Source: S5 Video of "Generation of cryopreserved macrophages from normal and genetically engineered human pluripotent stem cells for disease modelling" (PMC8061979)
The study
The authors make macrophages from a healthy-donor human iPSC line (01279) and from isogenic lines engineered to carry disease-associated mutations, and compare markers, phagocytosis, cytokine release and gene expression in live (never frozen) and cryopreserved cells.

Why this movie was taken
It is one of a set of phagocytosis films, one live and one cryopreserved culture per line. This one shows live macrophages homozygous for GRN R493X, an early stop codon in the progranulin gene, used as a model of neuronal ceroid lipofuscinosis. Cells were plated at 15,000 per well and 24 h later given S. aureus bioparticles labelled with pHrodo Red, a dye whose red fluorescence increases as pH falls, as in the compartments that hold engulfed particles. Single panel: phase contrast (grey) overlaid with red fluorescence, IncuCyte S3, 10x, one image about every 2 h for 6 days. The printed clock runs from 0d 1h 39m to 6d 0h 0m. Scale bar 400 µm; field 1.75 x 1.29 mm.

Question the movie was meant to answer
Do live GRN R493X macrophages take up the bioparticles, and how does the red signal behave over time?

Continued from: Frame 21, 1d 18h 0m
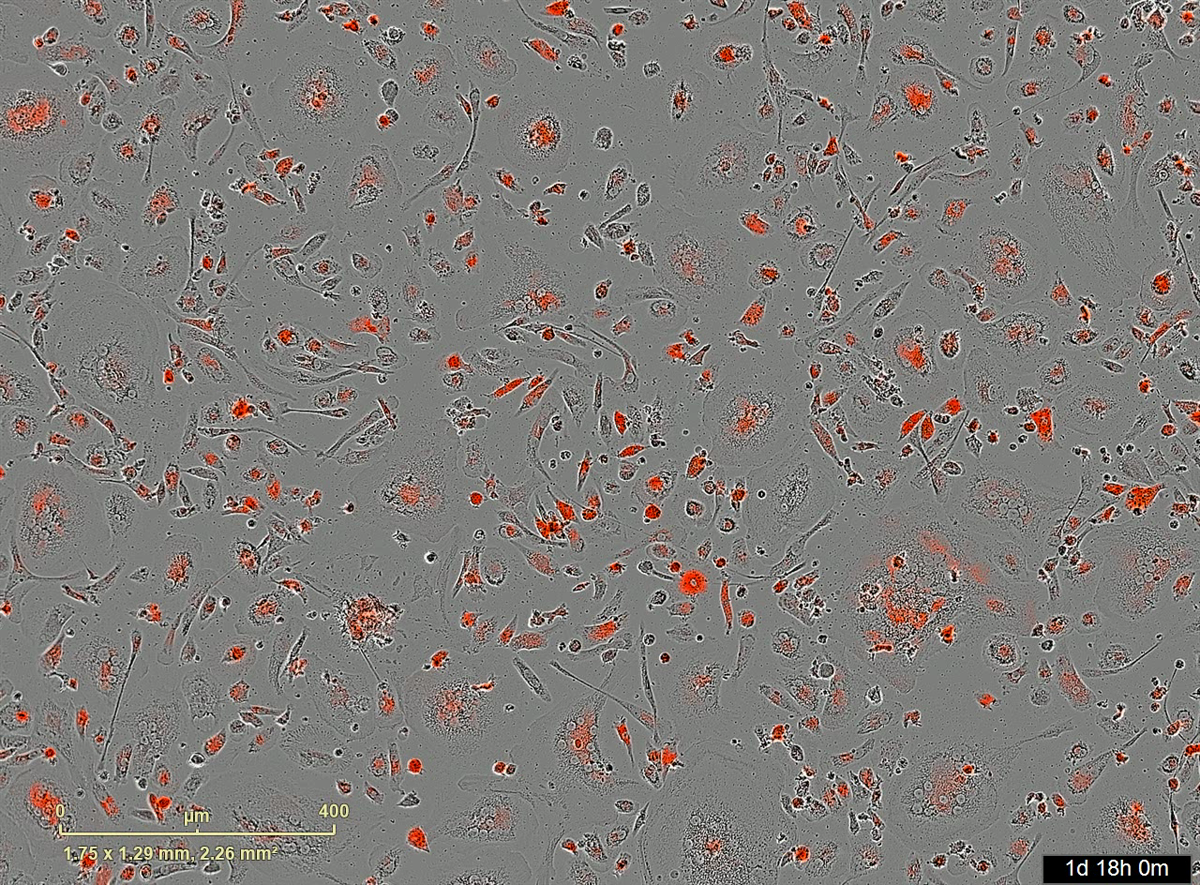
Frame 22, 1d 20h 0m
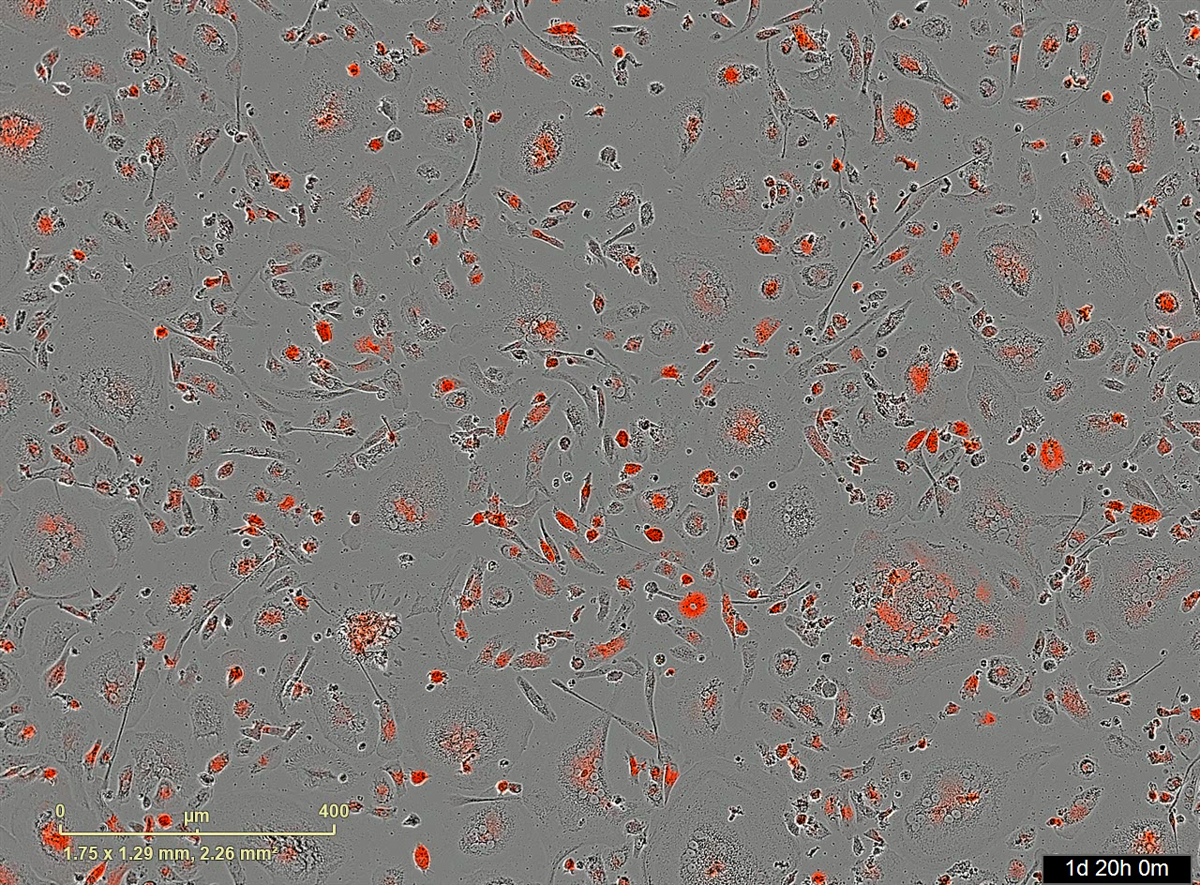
The macrophages are still rearranging stable acidic cargo at 44 h, again without a clear population-wide change in pHrodo signal. The giant cell's centre becomes rounder, and the patches that crossed its interior now lie mostly around the vacuole-rich core as a broken ring. Meanwhile the broad outward streak breaks up, leaving separate patches in the outer cytoplasm. Phagolysosomes probably move both inward and outward as the cytoskeleton reshapes the cell.

A second heavily loaded cell, to the upper right of the giant one, changes from an angular body into a broader oval with granular signal around a dimmer middle. It resembles the stationary disc near the field centre, which persists, so loaded cells can apparently lose polarity and spread evenly. The disc's lasting, spread form argues against immediate death. A vacuolated cell between the giant cell and the one right of centre also spreads, with almost no signal, so such spreading does not require a heavy load.

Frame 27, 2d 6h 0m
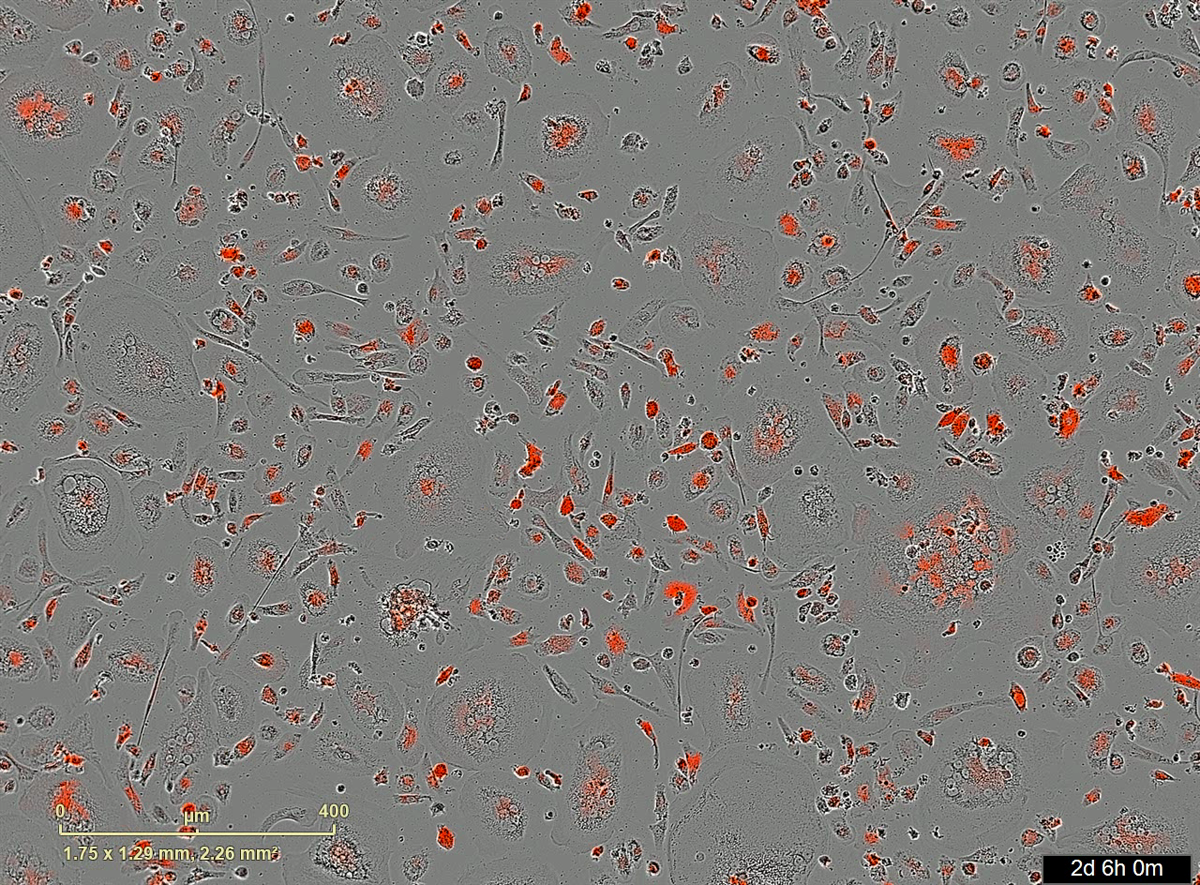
The macrophages keep their cargo acidic to 54 h, with no clear population-wide change in pHrodo signal. The giant cell contracts its core: it first pulls into a diamond with a trailing process, then gathers into a compact, rounder mass nearer its upper margin. Signal in the outer cytoplasm and the process fades while patches fill the core, so loaded phagolysosomes were probably carried inward; the broken ring was temporary.

The heavily loaded disc near the field centre repeatedly changes outline and ends as an open crescent, while the second disc becomes angular again. Their even spreading was therefore a passing state, and the reshaping further supports viability.

Several large cells now show more distinct, larger vacuoles, including one at the left side of the field and one above and left of centre. Fusion of endosomes or phagolysosomes, macropinosome swelling or lipid storage could explain this, with focus contributing. The vacuoles are mostly dim in pHrodo, which does not reveal their pH if they hold no particles. Without controls, they cannot be assigned to progranulin loss.

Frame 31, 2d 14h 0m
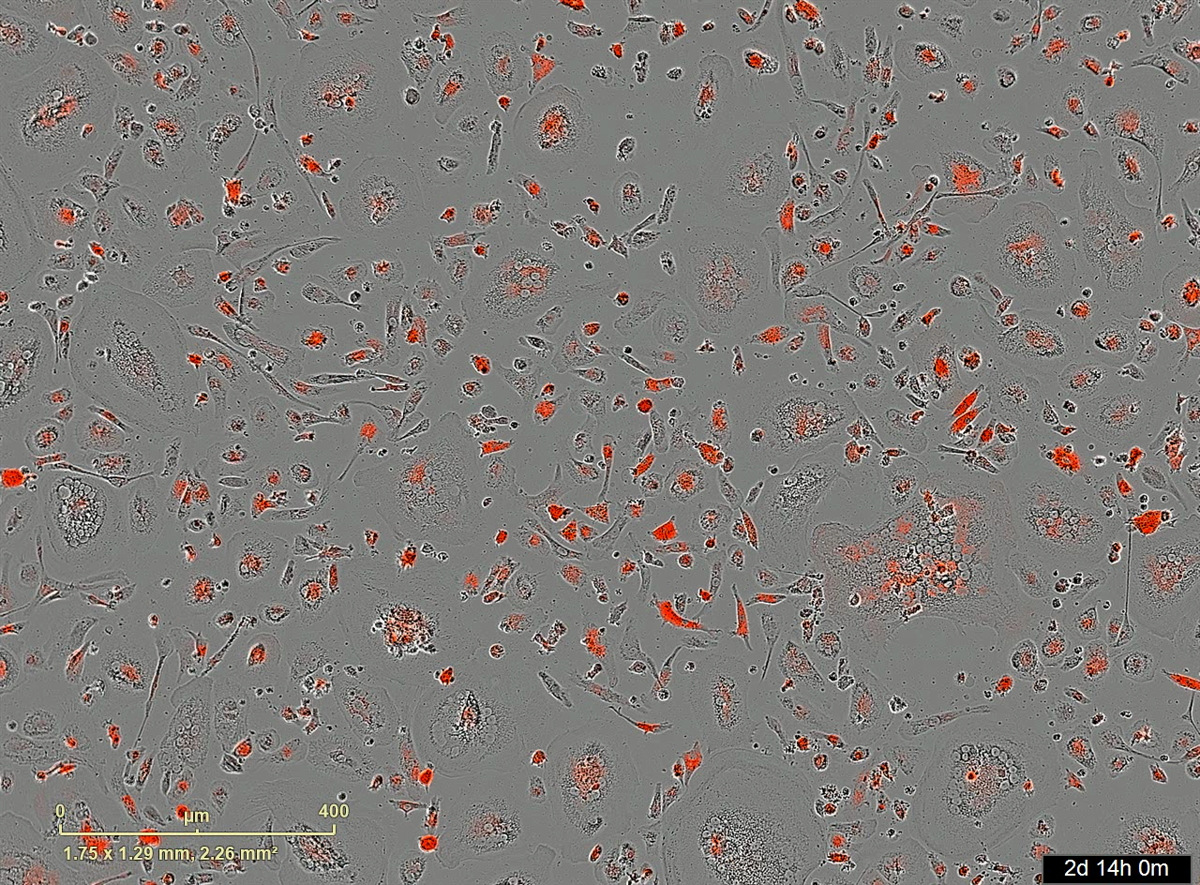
The macrophages keep most of their cargo acidic to 62 h, but signal in some large cells thins as their vacuole-rich cores reorganise. At the upper left, a large cell's broad pHrodo patch narrows to a streak among more distinct vacuoles; the large cell right of centre elongates and also dims. Redistribution, partial pH rise, dye loss or focus could explain this, while many small cells stay bright.

The giant cell reverses its compaction, spreading into a broad, flat-based triangle with signal-bearing, granular cytoplasm extending toward its signal-poor neighbour. The two come close together, yet the neighbour remains almost signal-free, so there is still no sign of cargo transfer.

Vacuoles change too: the cell at the left side fills with many medium-sized ones, whereas a cell below and left of centre draws its vacuolated core into a narrow granular spindle. Vacuole prominence is therefore partly reversible with cell shape, not simply progressive swelling. The crescent-shaped loaded cell near the centre elongates again, confirming that it remains able to polarise.

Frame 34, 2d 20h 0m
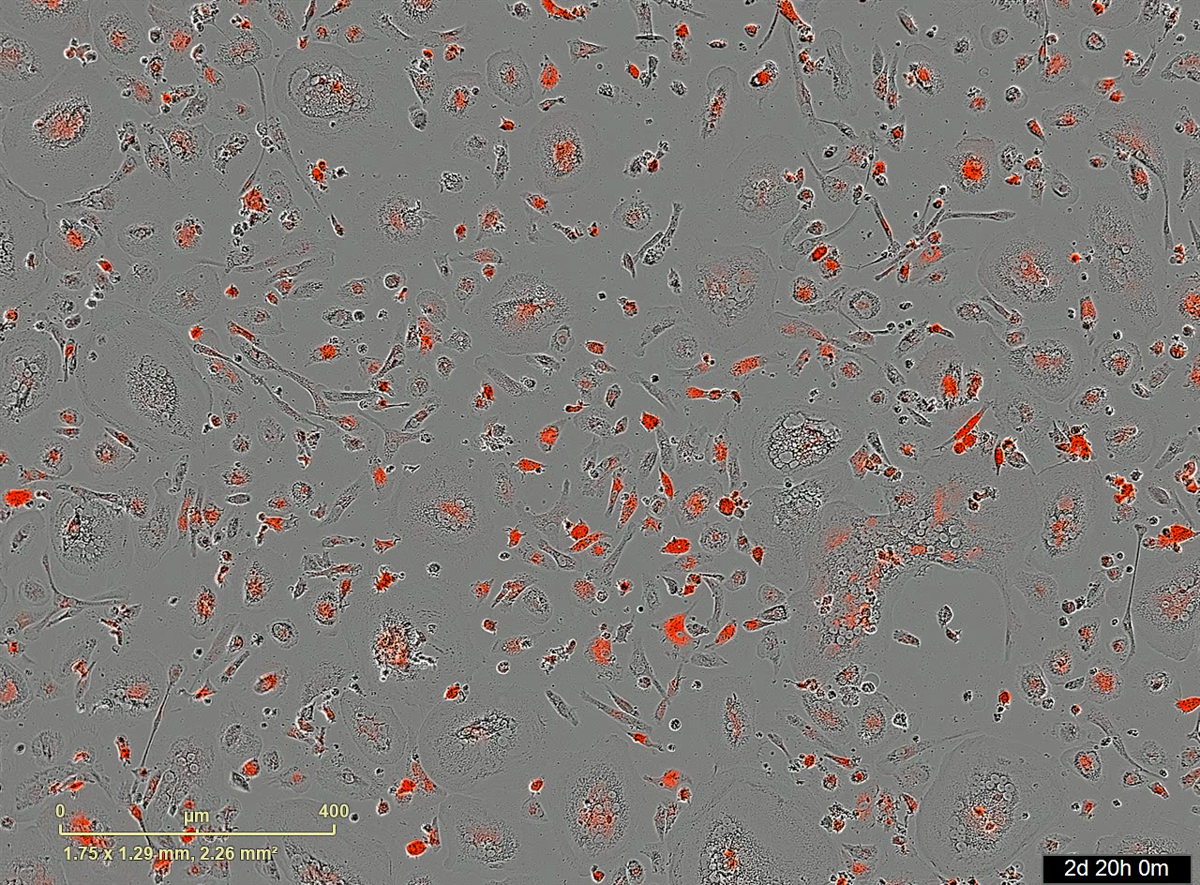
The giant cell is actively reshaping its edge while keeping its cargo acidic. Within the first two hours its flat lower margin pulls in to a concave arch, with limbs still reaching down on either side. That shape suggests actomyosin contraction between anchored adhesions. Vacuoles and pHrodo-positive compartments then fill the left limb, while the right one thins to a tail. Most of the load therefore moves with the cytoplasm, although part of the cell still anchors behind it. The signal-poor neighbour lies against the left limb, again without visible gain of cargo.

Vacuoles change in opposite directions. The large cell right of centre develops bigger ones, some crowded at its core's edge, as its pHrodo signal becomes sparse; homotypic fusion or fluid influx is likely, with cargo displaced, diluted or less acidic. The left-side cell instead loses many distinct vacuoles as its core condenses, perhaps by shrinkage or fission.

A slow decline is now measurable: by 68 h population signal is about 17% below its 16 h peak, with somewhat more lost from dimmer, spread-out signal than from intensely loaded small cells. Fine specks on open substrate have thinned by over 40% since the first day, which fits slow scavenging, though detachment or breakdown could contribute.

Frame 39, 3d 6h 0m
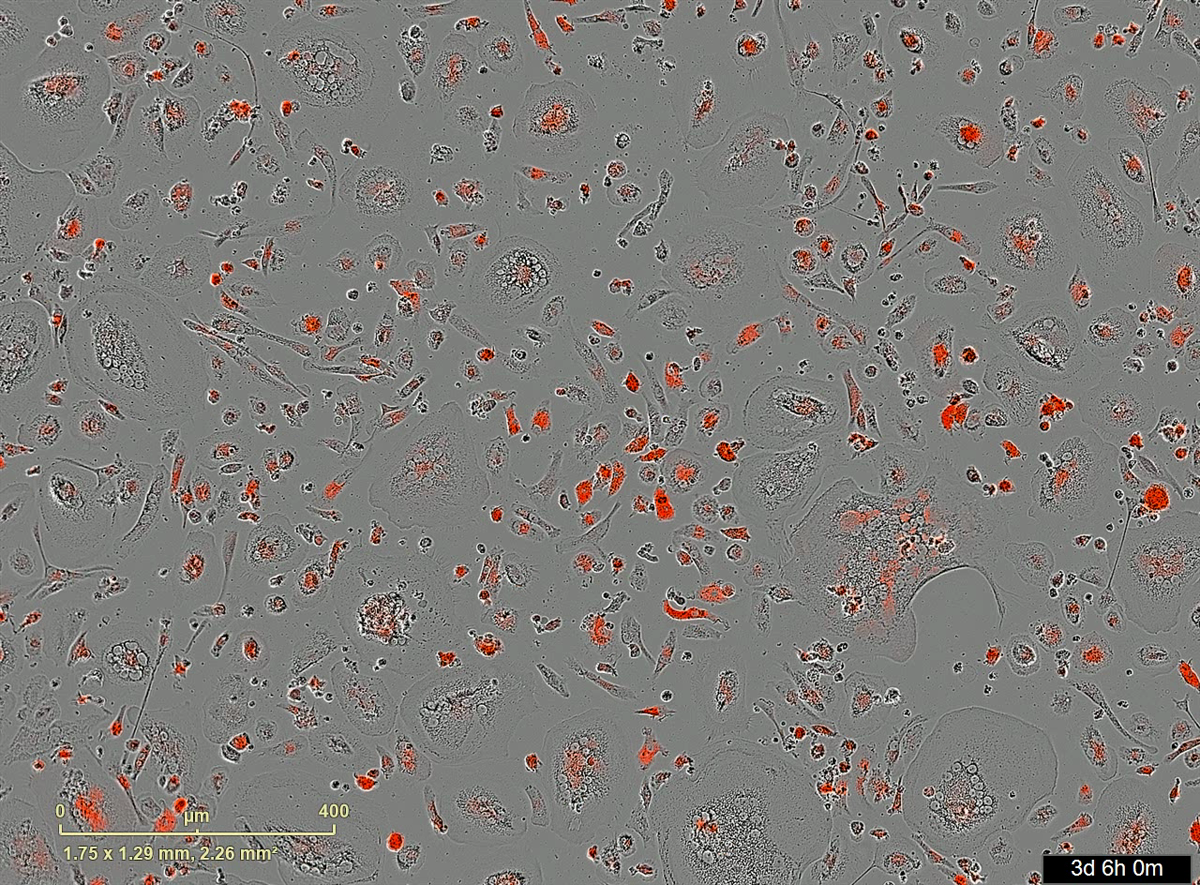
The giant cell goes through another round of spreading and contraction while its load stays acidic. By 70 h the arch has flattened as the cell becomes a diagonal band, but the thin tail is still joined to its upper end. Vacuoles and pHrodo-positive compartments collect toward the band's lower end, then move back up as a broad sheet spreads; by 78 h the core is compact and a deep concave edge hangs between a lower lobe and the same tail. An arch that flattens and returns around one lasting anchor supports my earlier idea of actomyosin tension between adhesions. The signal-poor neighbour reshapes alongside but still gains no visible cargo.

The large cell just above loses its biggest vacuoles as its core narrows, so that swelling was reversible, perhaps through fission or fluid loss. The cell above and left of centre does the opposite: its core rounds up with prominent vacuoles, leaving sparse signal.

The population is now clearly losing pHrodo signal, by about 15% in ten hours and to nearly 30% below its peak. Large cells such as the one at lower right thin, and there are fewer intensely bright small cells. Digestion with dye loss, rising pH or loss of loaded cells could each contribute.

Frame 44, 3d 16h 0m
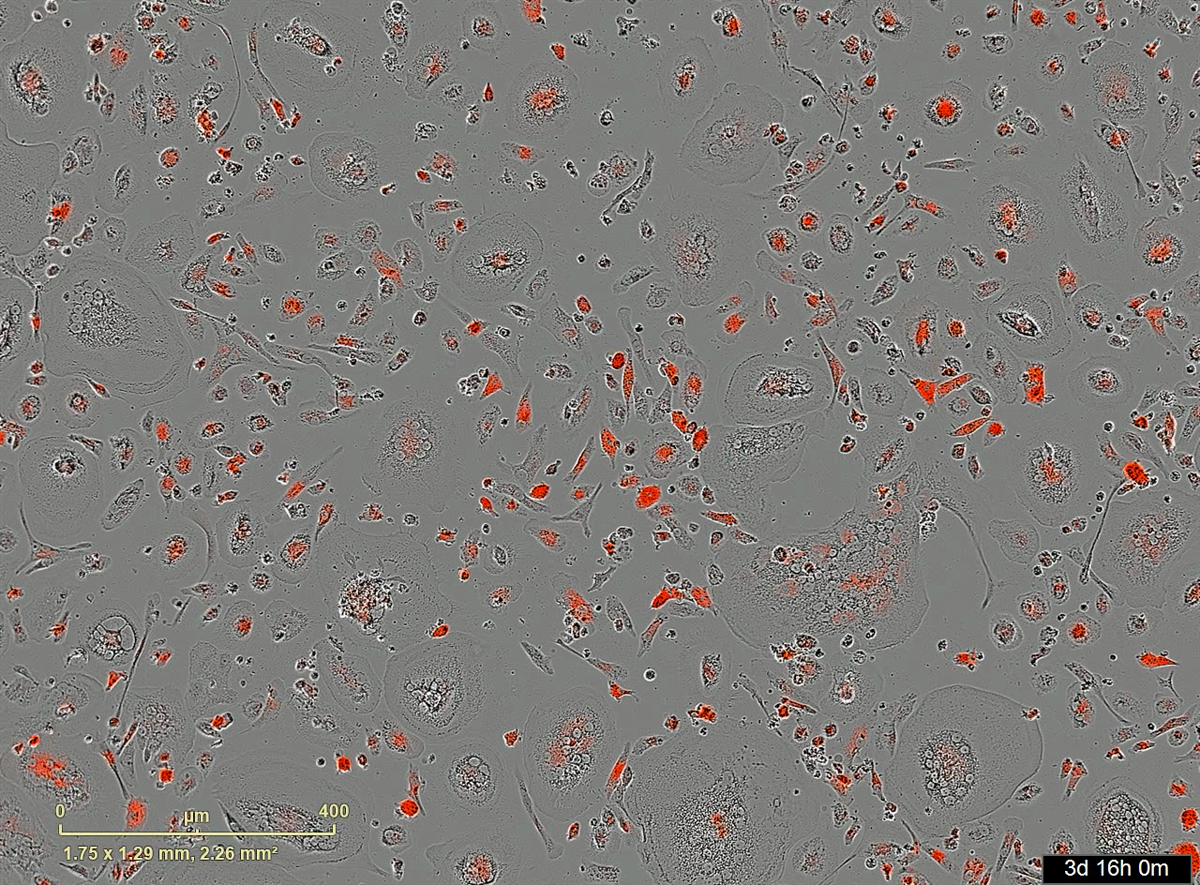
The giant cell reverses its polarity and spreads out. Its lower arch opens and is replaced by an outward-bulging edge by 82 h. Between 82 and 86 h a broad sheet advances downward, and the concave edge reappears on the opposite, upper side, so adhesion and contraction are probably re-patterned rather than fixed. As the core flattens, its vacuoles separate into a wide field and pHrodo becomes sparser patches among them. Dispersal contributes, but signal summed over the whole cell also falls by over 40% between 76 and 86 h, only partly because compact bodies leave it, so acidic dye is probably being lost as well. The former right limb becomes a thin, nearly signal-free strand still joined to the cell's upper corner by a narrow neck. The neighbour above stays signal-poor.

Many compact bodies over the core shift to its margins, leaving few inside by 88 h. This weakens my 28 h preference for engulfed cells: at least some probably sat on top.

Vacuoles remain reversible: the core above and left of centre flattens and loses its prominent ones, while a cell below and left of centre rounds up with distinct ones. Population signal holds near 30% below its peak, with many small cells still bright.

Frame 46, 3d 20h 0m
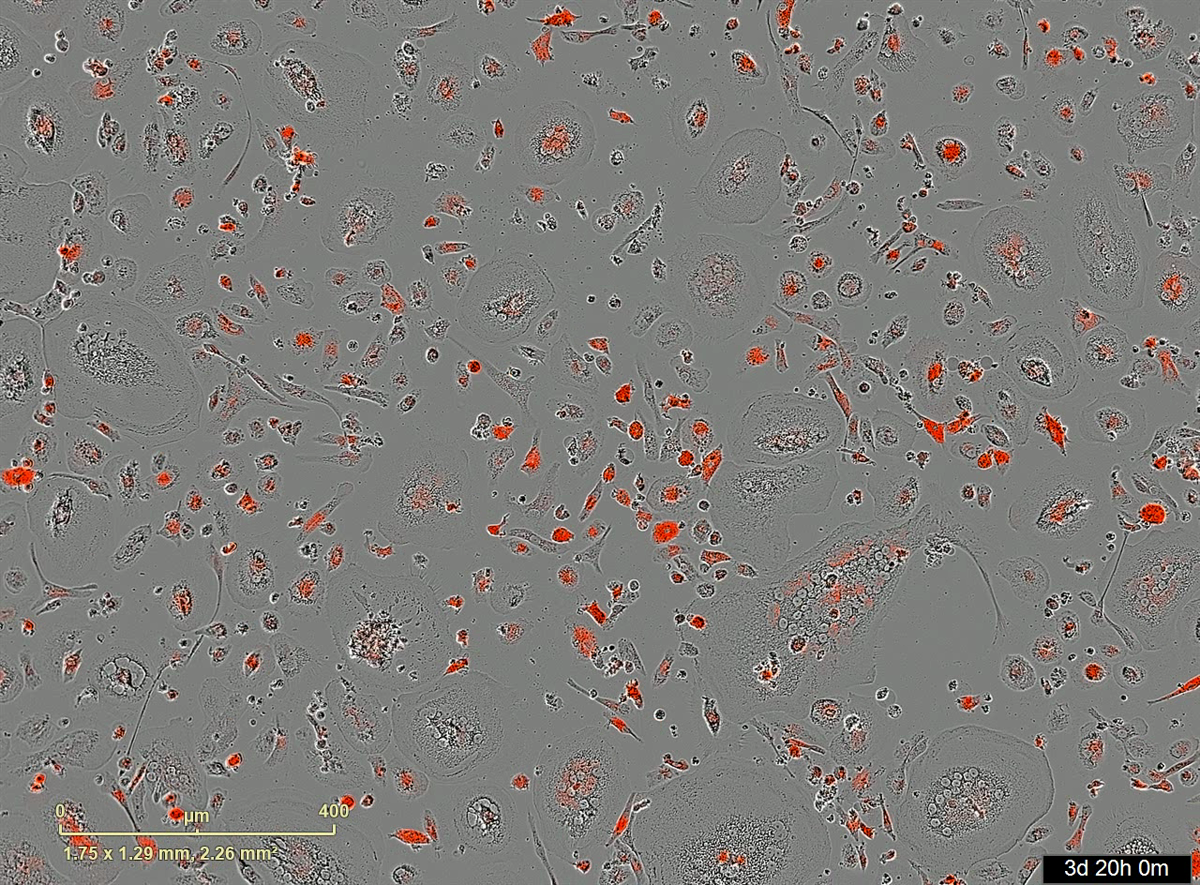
The giant cell contracts and then spreads again, keeping its load acidic while its vacuoles reorganise. Within two hours the broad lower sheet of 88 h pulls in and the core narrows to a diagonal band, crowding the pHrodo patches. By 92 h the band has widened, with many large, distinct vacuoles and patchy signal between and over them. Adhesion turnover and actomyosin contraction probably drive the shape change; vacuole fusion, swelling or a change in cell thickness could explain their prominence. The neighbour above still gains no visible signal.

Below and left of centre, the core that had rounded up flattens and loses its prominent vacuoles, again showing reversibility. Beside it, the granular clump formed by 42 h persists amid thin cytoplasm, but it now holds only about a quarter of the signal it had then. Digestion in a surviving cell or loss of acidity in dying ones would both explain this.

Small bright cells still elongate and contract, while population signal slips further, to about a third below its peak.

